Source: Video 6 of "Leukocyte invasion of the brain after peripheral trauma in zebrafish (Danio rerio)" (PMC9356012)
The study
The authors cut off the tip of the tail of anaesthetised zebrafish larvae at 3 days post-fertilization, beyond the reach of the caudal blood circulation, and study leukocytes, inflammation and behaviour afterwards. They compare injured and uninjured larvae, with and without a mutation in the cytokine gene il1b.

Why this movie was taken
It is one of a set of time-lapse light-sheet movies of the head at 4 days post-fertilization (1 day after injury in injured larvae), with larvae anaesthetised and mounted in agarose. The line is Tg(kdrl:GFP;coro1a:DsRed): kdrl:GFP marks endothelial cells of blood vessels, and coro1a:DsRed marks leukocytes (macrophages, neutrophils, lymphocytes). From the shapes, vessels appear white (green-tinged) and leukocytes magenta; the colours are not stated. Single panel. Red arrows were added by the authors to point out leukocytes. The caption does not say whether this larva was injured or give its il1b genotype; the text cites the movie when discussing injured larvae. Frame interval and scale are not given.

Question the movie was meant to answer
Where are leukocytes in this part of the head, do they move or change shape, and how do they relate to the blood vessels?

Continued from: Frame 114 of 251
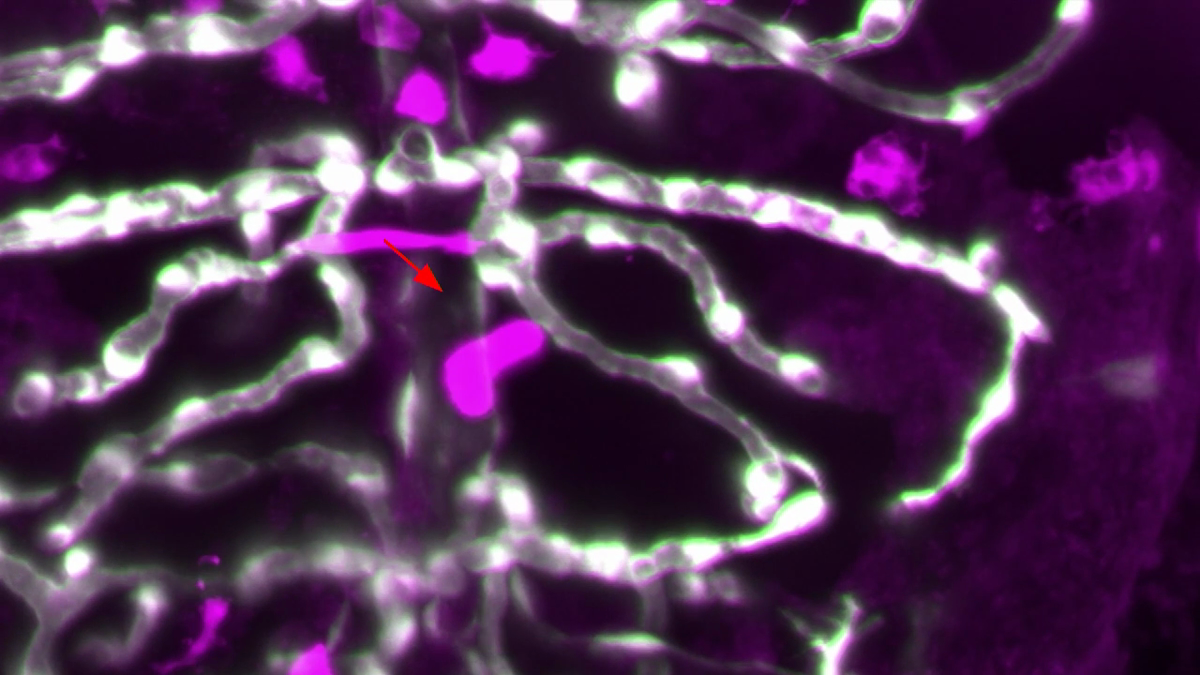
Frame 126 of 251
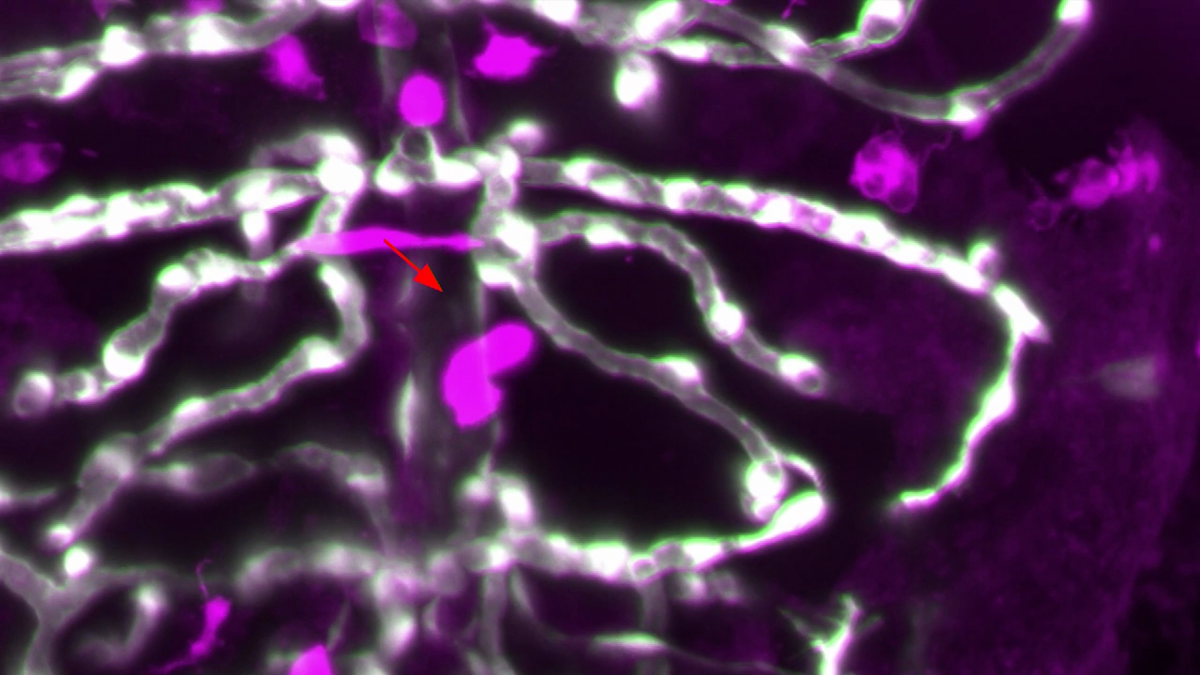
The migrating leukocyte lets go of the branch and continues turning along the midline vessel. In a single step its rear shortens and rounds up just clear of the branch wall, while its front lengthens along the vessel into an angular, uneven edge, as expected when actin-driven spreading continues ahead and the rear contracts. The front also sends a small bulge back over the vessel's near margin, and the kdrl:GFP line still runs straight across the cell. A front that spills over the margin is less likely to be confined in the lumen, so crawling on the outer surface regains some support, though depth remains unresolved.

The thin leukocyte stays anchored at both ends, its leading neck slimmer. The midline leukocyte loses its corners and rounds up. Both ragged cells extend fine processes. The far lateral one's process is again visible along its length, ending in a loop-like tip where the knob lay before, which supports an anchored foothold; the loop could also be a cup for engulfing material. The vessels are unchanged.

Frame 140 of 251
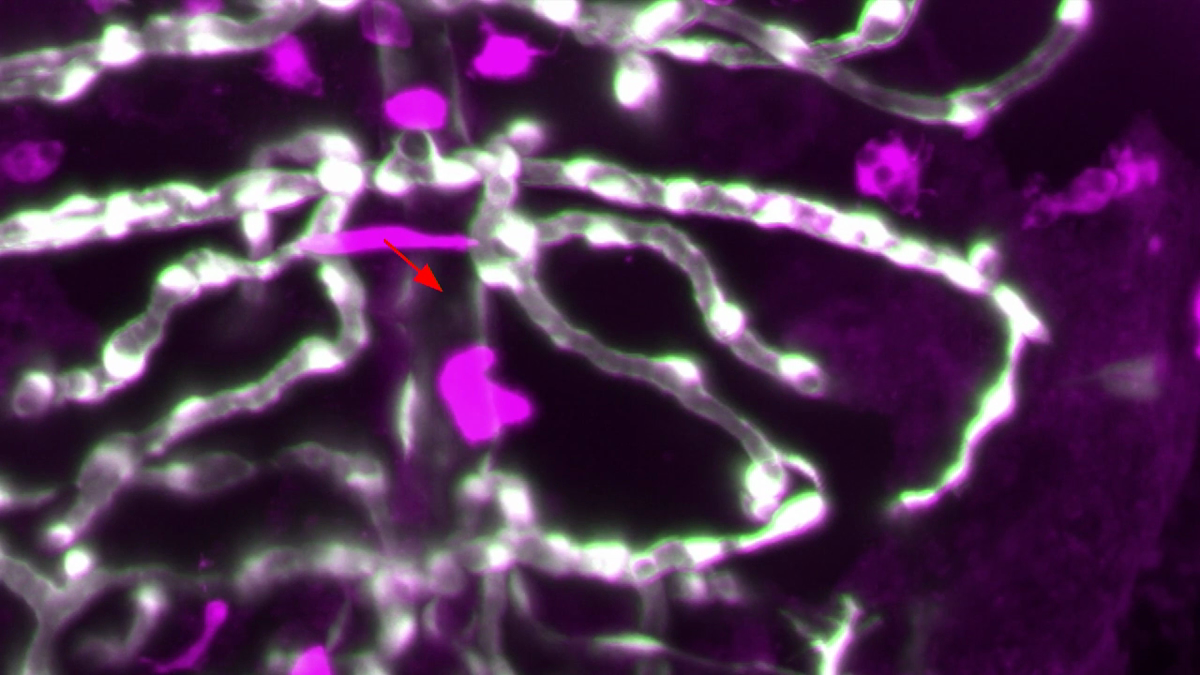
The migrating leukocyte gives up its old rear and builds a new protrusion lower along the midline vessel's margin. In the first step the rear lobe shortens, while the small bulge that spilled over the margin grows into a second lobe, leaving a notch between them. In the second, the old rear shrinks to a knob at the margin, and the new lobe tapers away from the midline as the body lengthens along the vessel. Competing actin-driven protrusions, with one winning, would explain this. The kdrl:GFP margin still runs straight across the cell, and this fresh extension outside it further favours crawling on the outer surface over entry into the lumen, though depth is unresolved.

The thin leukocyte barely changes, still bridging the midline. The midline leukocyte broadens, then flattens beside a small vessel loop, its nearest approach so far. The microglia-like cell's hooked upper process dwindles to a faint tip. The far lateral ragged cell's process thickens into an arm as cytoplasm fills it along the same path, consistent with the cell moving its body up to its anchored tip; engulfment remains unproven. The vessels stay unchanged.

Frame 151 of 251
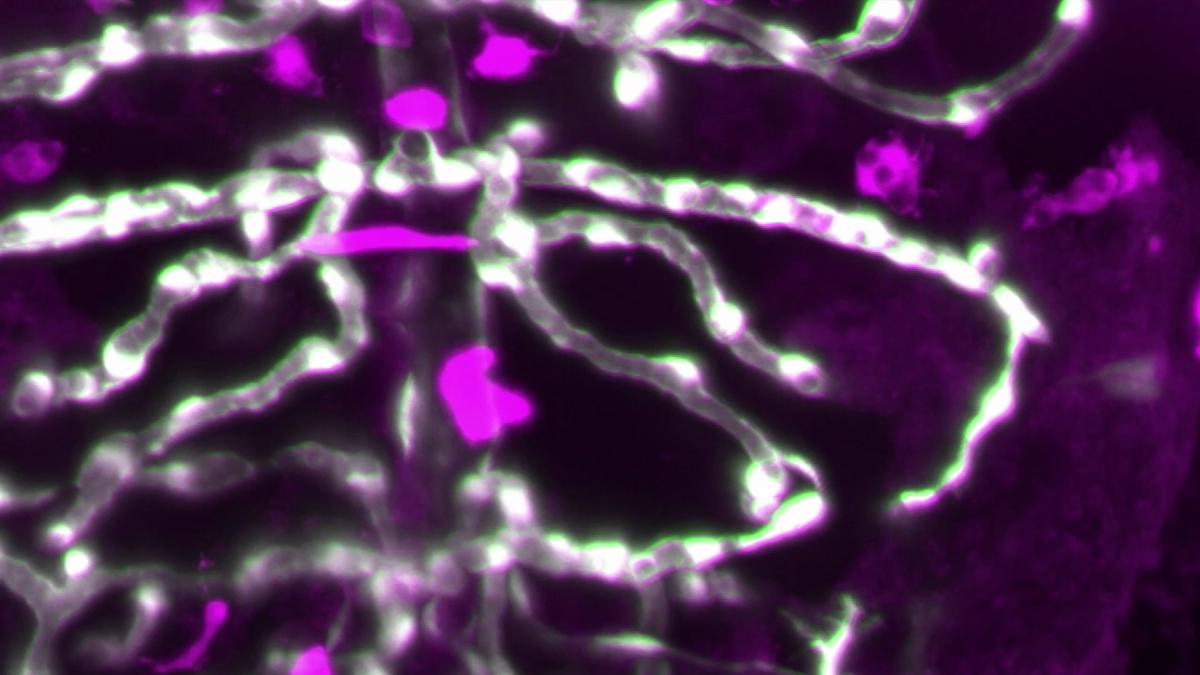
The leukocytes and the endothelial network show no change over this interval, so this is probably another held time point and not a pause in migration. The migrating leukocyte keeps its notch, the knob left from its old rear and the lobe tapering away from the midline. Even the hollows of the ragged cell are unaltered.

The authors' arrow has gone, uncovering the stretch of midline vessel between the migrating leukocyte and the thin one. No coro1a:DsRed process or trail visibly links the two cells there, so nothing suggests that they are in contact. The thin leukocyte is now seen as one unbroken strand across the midline, thickest partway along, consistent with a cell still stretched between two attachments.

The vessel's faint kdrl:GFP margin continues in line above, across and below the migrating leukocyte, so the cell is not visibly deforming the wall. Because merged signals would show that line whether the cell lay over, under or through the wall, its continuity alone supports crawling outside less strongly than I implied; the lobe beyond the margin is the better evidence.

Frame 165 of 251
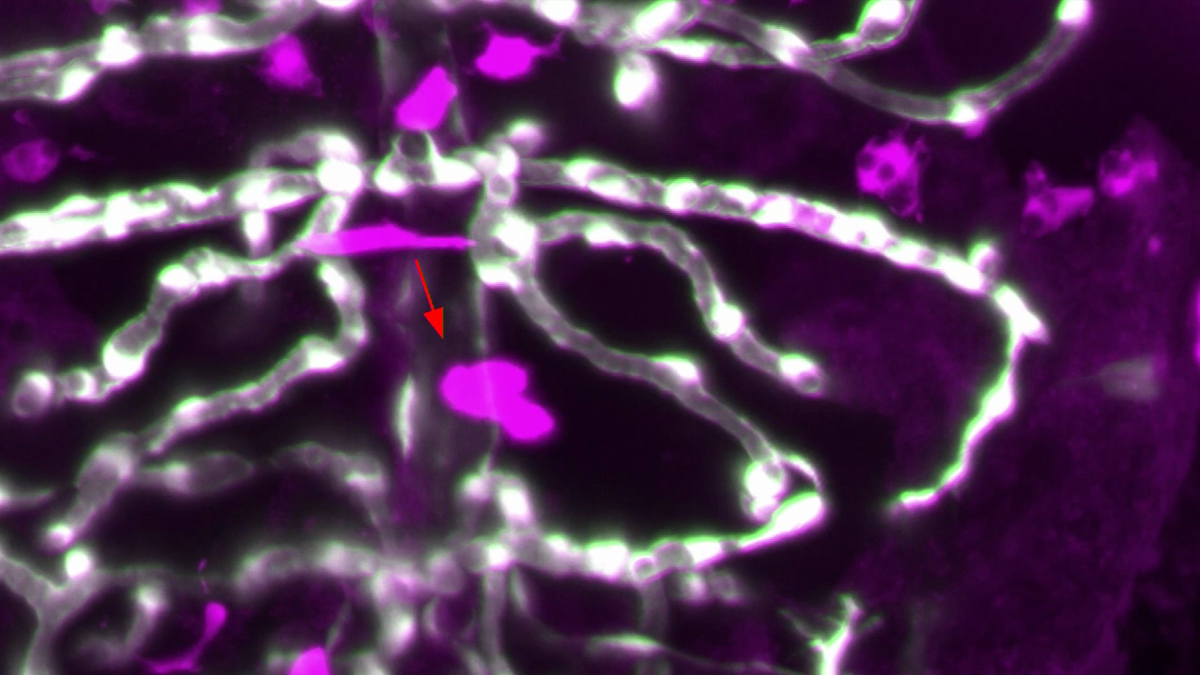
The migrating leukocyte is backing off the midline vessel and crawling out into the next gap between branches, beyond the branch it crossed earlier. In the first of two steps, its part along the vessel shortens while the lobe outside the margin lengthens; in the second, the knob left from its old rear swells again and most of the cell shifts outward. The winning protrusion is thus pulling the body back across the margin, probably with contraction on the vessel side. The cell stays broad there and the wall undistorted, which favours movement along the vessel's outer surface, though depth is unresolved.

The midline leukocyte stretches obliquely away from the small vessel loop, probably polarising to move, while the thin leukocyte stays anchored. The microglia-like cell's hooked upper tip strengthens, then fades again, as expected of probing. The far lateral ragged cell separates into two bodies: one that has followed the extended process toward the midline, and one that stays put. A waist between an upper and a lower part was visible earlier, so these were probably two cells in contact; division is possible, but no mitotic rounding was seen.

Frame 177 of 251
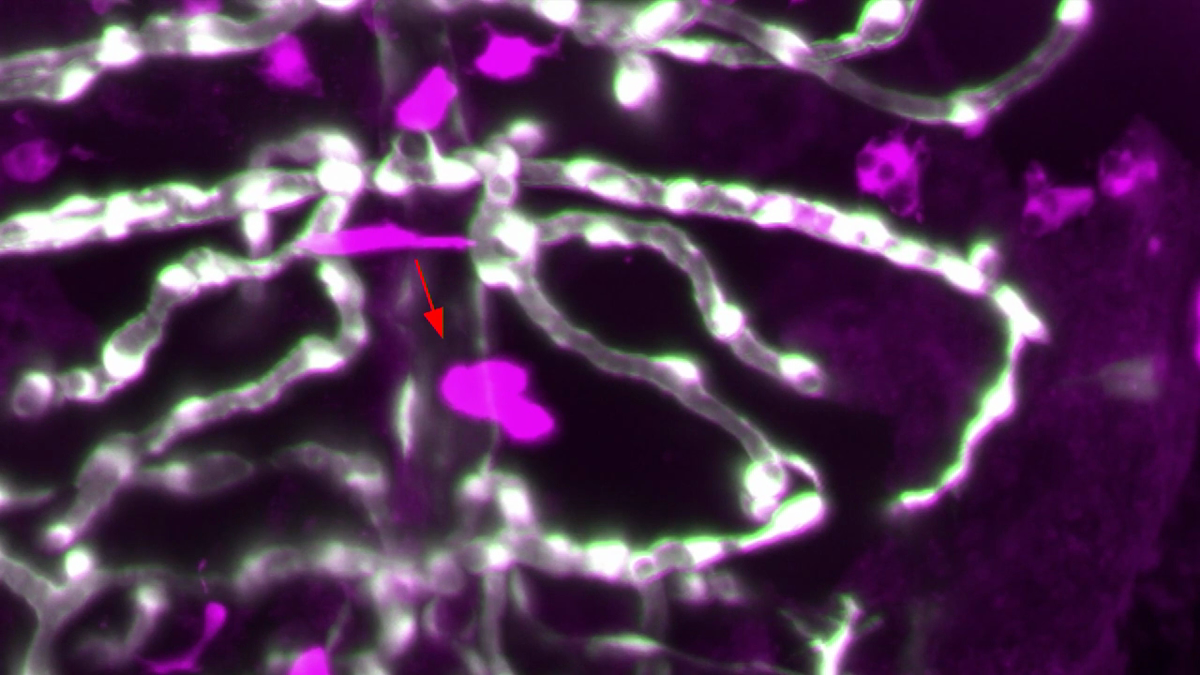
The leukocytes and vessels do not visibly change over this interval. The migrating leukocyte still straddles the midline vessel's margin with the same notch and outer lobe, and the thin leukocyte, the midline leukocyte and the hollows of the ragged cells are also unaltered. This is probably another held time point, so it cannot show whether the migrating cell has stopped backing off the vessel.

The still view does show a coro1a:DsRed patch within the outline of the long lateral branch, bordered by kdrl:GFP on both sides. It has lain in the same place since the start, unlike the leukocytes that crawl, and it does not spill beyond the walls. It could be a stationary leukocyte inside the lumen or flattened against the wall, or signal that is not from a leukocyte at all; projection cannot separate these. A tiny coro1a:DsRed speck also remains fixed in the gap between the curved branch and its neighbour, near where the migrating cell began. It is probably debris the cell shed, although its origin is unproven.

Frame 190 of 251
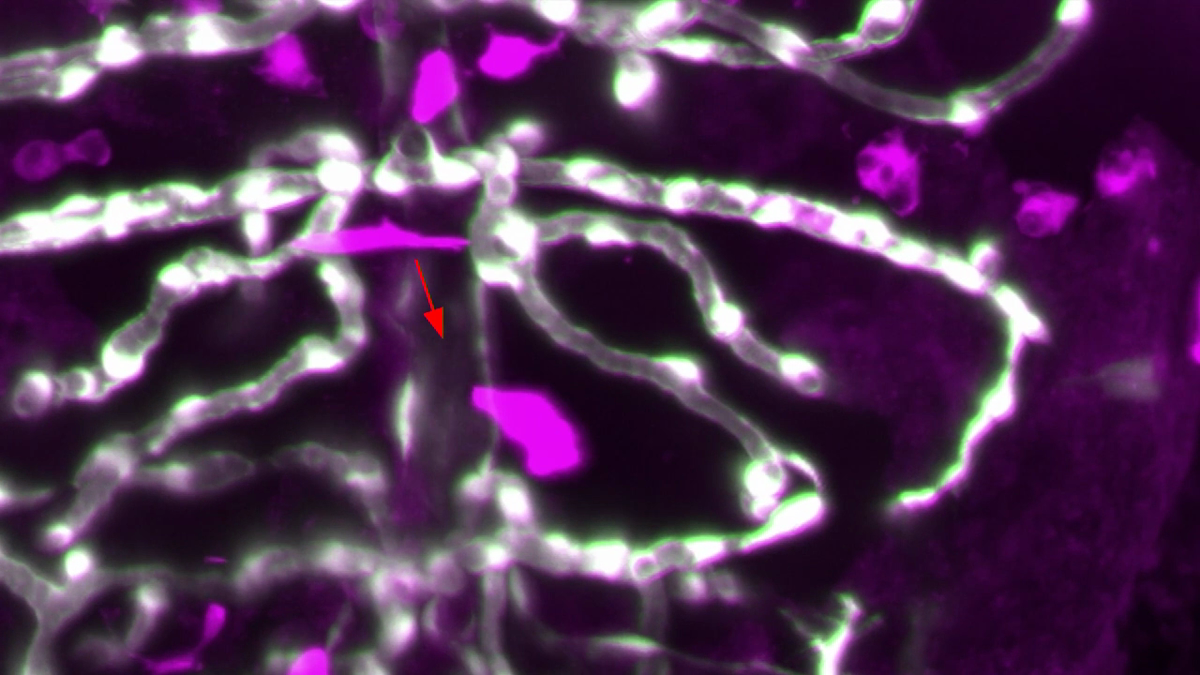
The migrating leukocyte settles on one direction and pulls almost completely off the midline vessel into the gap between the branches. In the first of two steps, the notch and the swollen old-rear knob disappear as the cell becomes a smooth oblique body. In the second, the part over the vessel shrinks to a narrow, blunt tail at the margin, while a broad front spreads away. The outer lobe has thus won over its competitors, with rear contraction drawing the body after it. The uncovered kdrl:GFP margin is continuous, consistent with reversible crawling on the outer surface, although exit through a wall that resealed cannot be excluded.

The thin leukocyte raises a small spur mid-bridge but stays anchored. The midline leukocyte straightens along the vessel and starts back toward the head, away from the junctions. The far lateral body nearer the midline gathers in its processes and edges farther from its neighbour. On the opposite side, a rounded leukocyte extends an arm ending in a hollow bulb, possibly a phagocytic cup, though no engulfed target is visible. The microglia-like cell's upper tip remains as a short bar, with no visible link to the body.

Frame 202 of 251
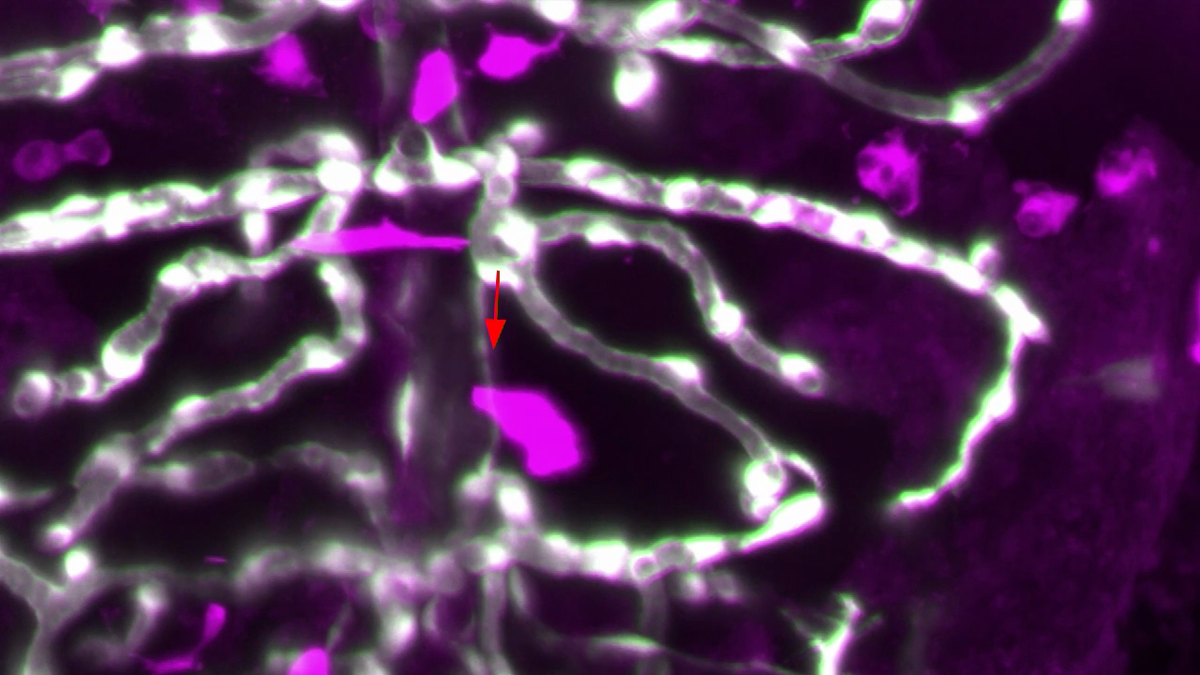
The leukocytes and the endothelial network do not visibly change over this interval. The migrating leukocyte keeps its broad front in the gap between the branches and its blunt tail across the midline vessel's margin, so this is probably another held time point. It cannot show whether the tail is about to let go.

The authors' arrow has moved from the midline vessel's interior to its near wall, just above the tail, so they are probably highlighting how this cell relates to the wall, perhaps as an exit from the vessel. A lobe outside the margin would also be expected of a cell partway through the wall, so that evidence for surface crawling is weaker than I implied. Surface crawling still needs fewer steps, because the cell began outside the branches and would have had to enter and leave the lumen, and it showed no obvious waist while straddling the margin. Depth remains unresolved.

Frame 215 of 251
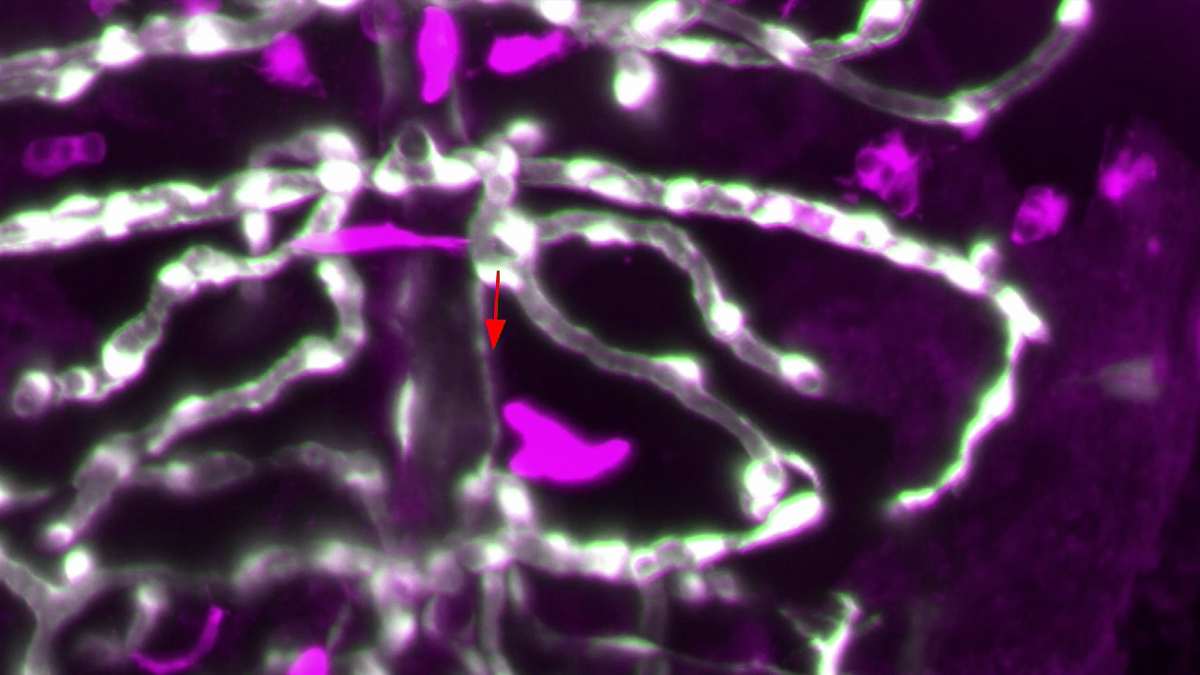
The migrating leukocyte lets go of the midline vessel and crawls into the gap between the branches. In the first of two steps, its blunt tail slips off the near margin, leaving only a tapered tip beside the wall as the front broadens. In the second, that tip shortens and rounds up clear of the margin, while the front narrows into a lobe pointing away from the midline. Rear de-adhesion and contraction, with actin-driven protrusion ahead, would explain this order. The kdrl:GFP margin shows no gap or coro1a:DsRed remnant where the tail left. This fits detachment from the outer surface, but a completed exit through a quickly resealed wall could look the same.

The thin leukocyte flattens its spur but stays anchored. The midline leukocyte elongates along the vessel and moves farther from the junctions. The microglia-like cell draws out into a thin crescent as the last trace of its upper process disappears, and the opposite rounded leukocyte pulls its bulb-ended arm into a short rod, so engulfment there remains unproven. The vessels are unchanged.

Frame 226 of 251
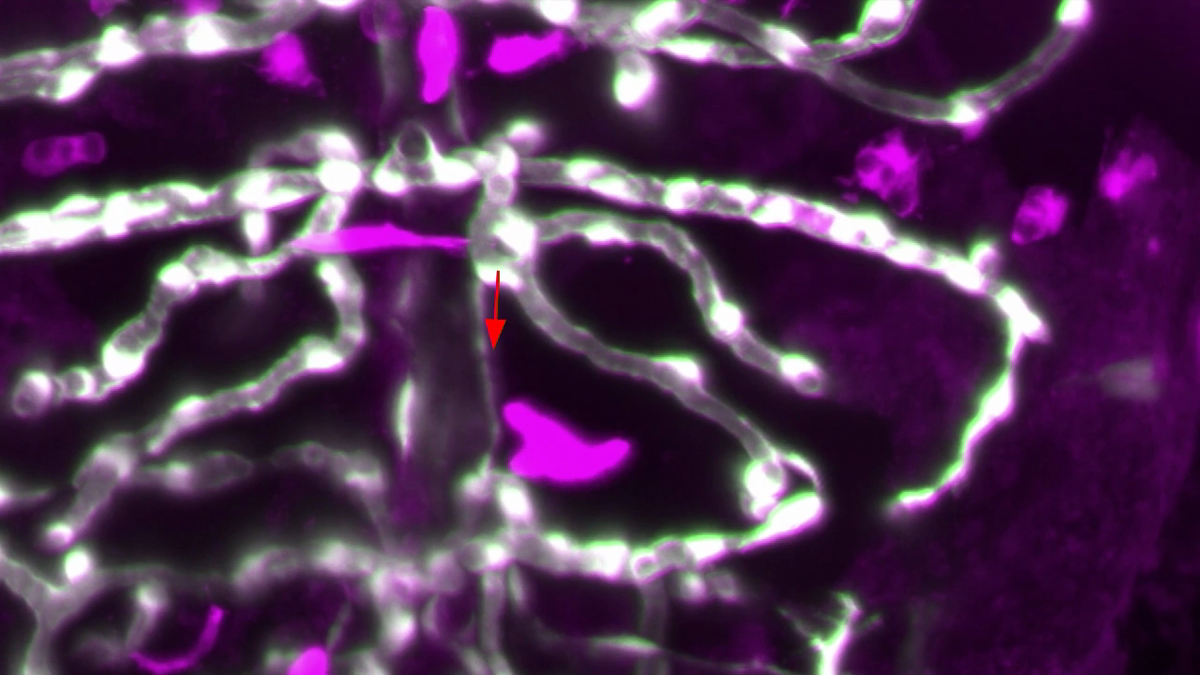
The leukocytes and endothelial network do not visibly change over this interval. The migrating leukocyte keeps its rounded rear and outward-pointing lobe, and the thin leukocyte still bridges the midline, so this is probably another held time point and cannot show whether the freed cell has paused.

A narrow dark gap separates the migrating leukocyte's rear from the kdrl:GFP margin, with no visible tether across it. This supports the view that the cell has let go of the midline vessel, although a strand too thin to resolve could remain.

The coro1a:DsRed patch in the long lateral branch is still in its original place, bordered by the walls. If it is a leukocyte, it is adherent or trapped rather than carried in flowing blood, but its identity and depth remain open. The two channels are slightly offset along the vessel edges, by roughly a tenth of a branch's width, so fine overlaps, such as the thin leukocyte's tip at the junction, are weaker evidence of contact than I implied.

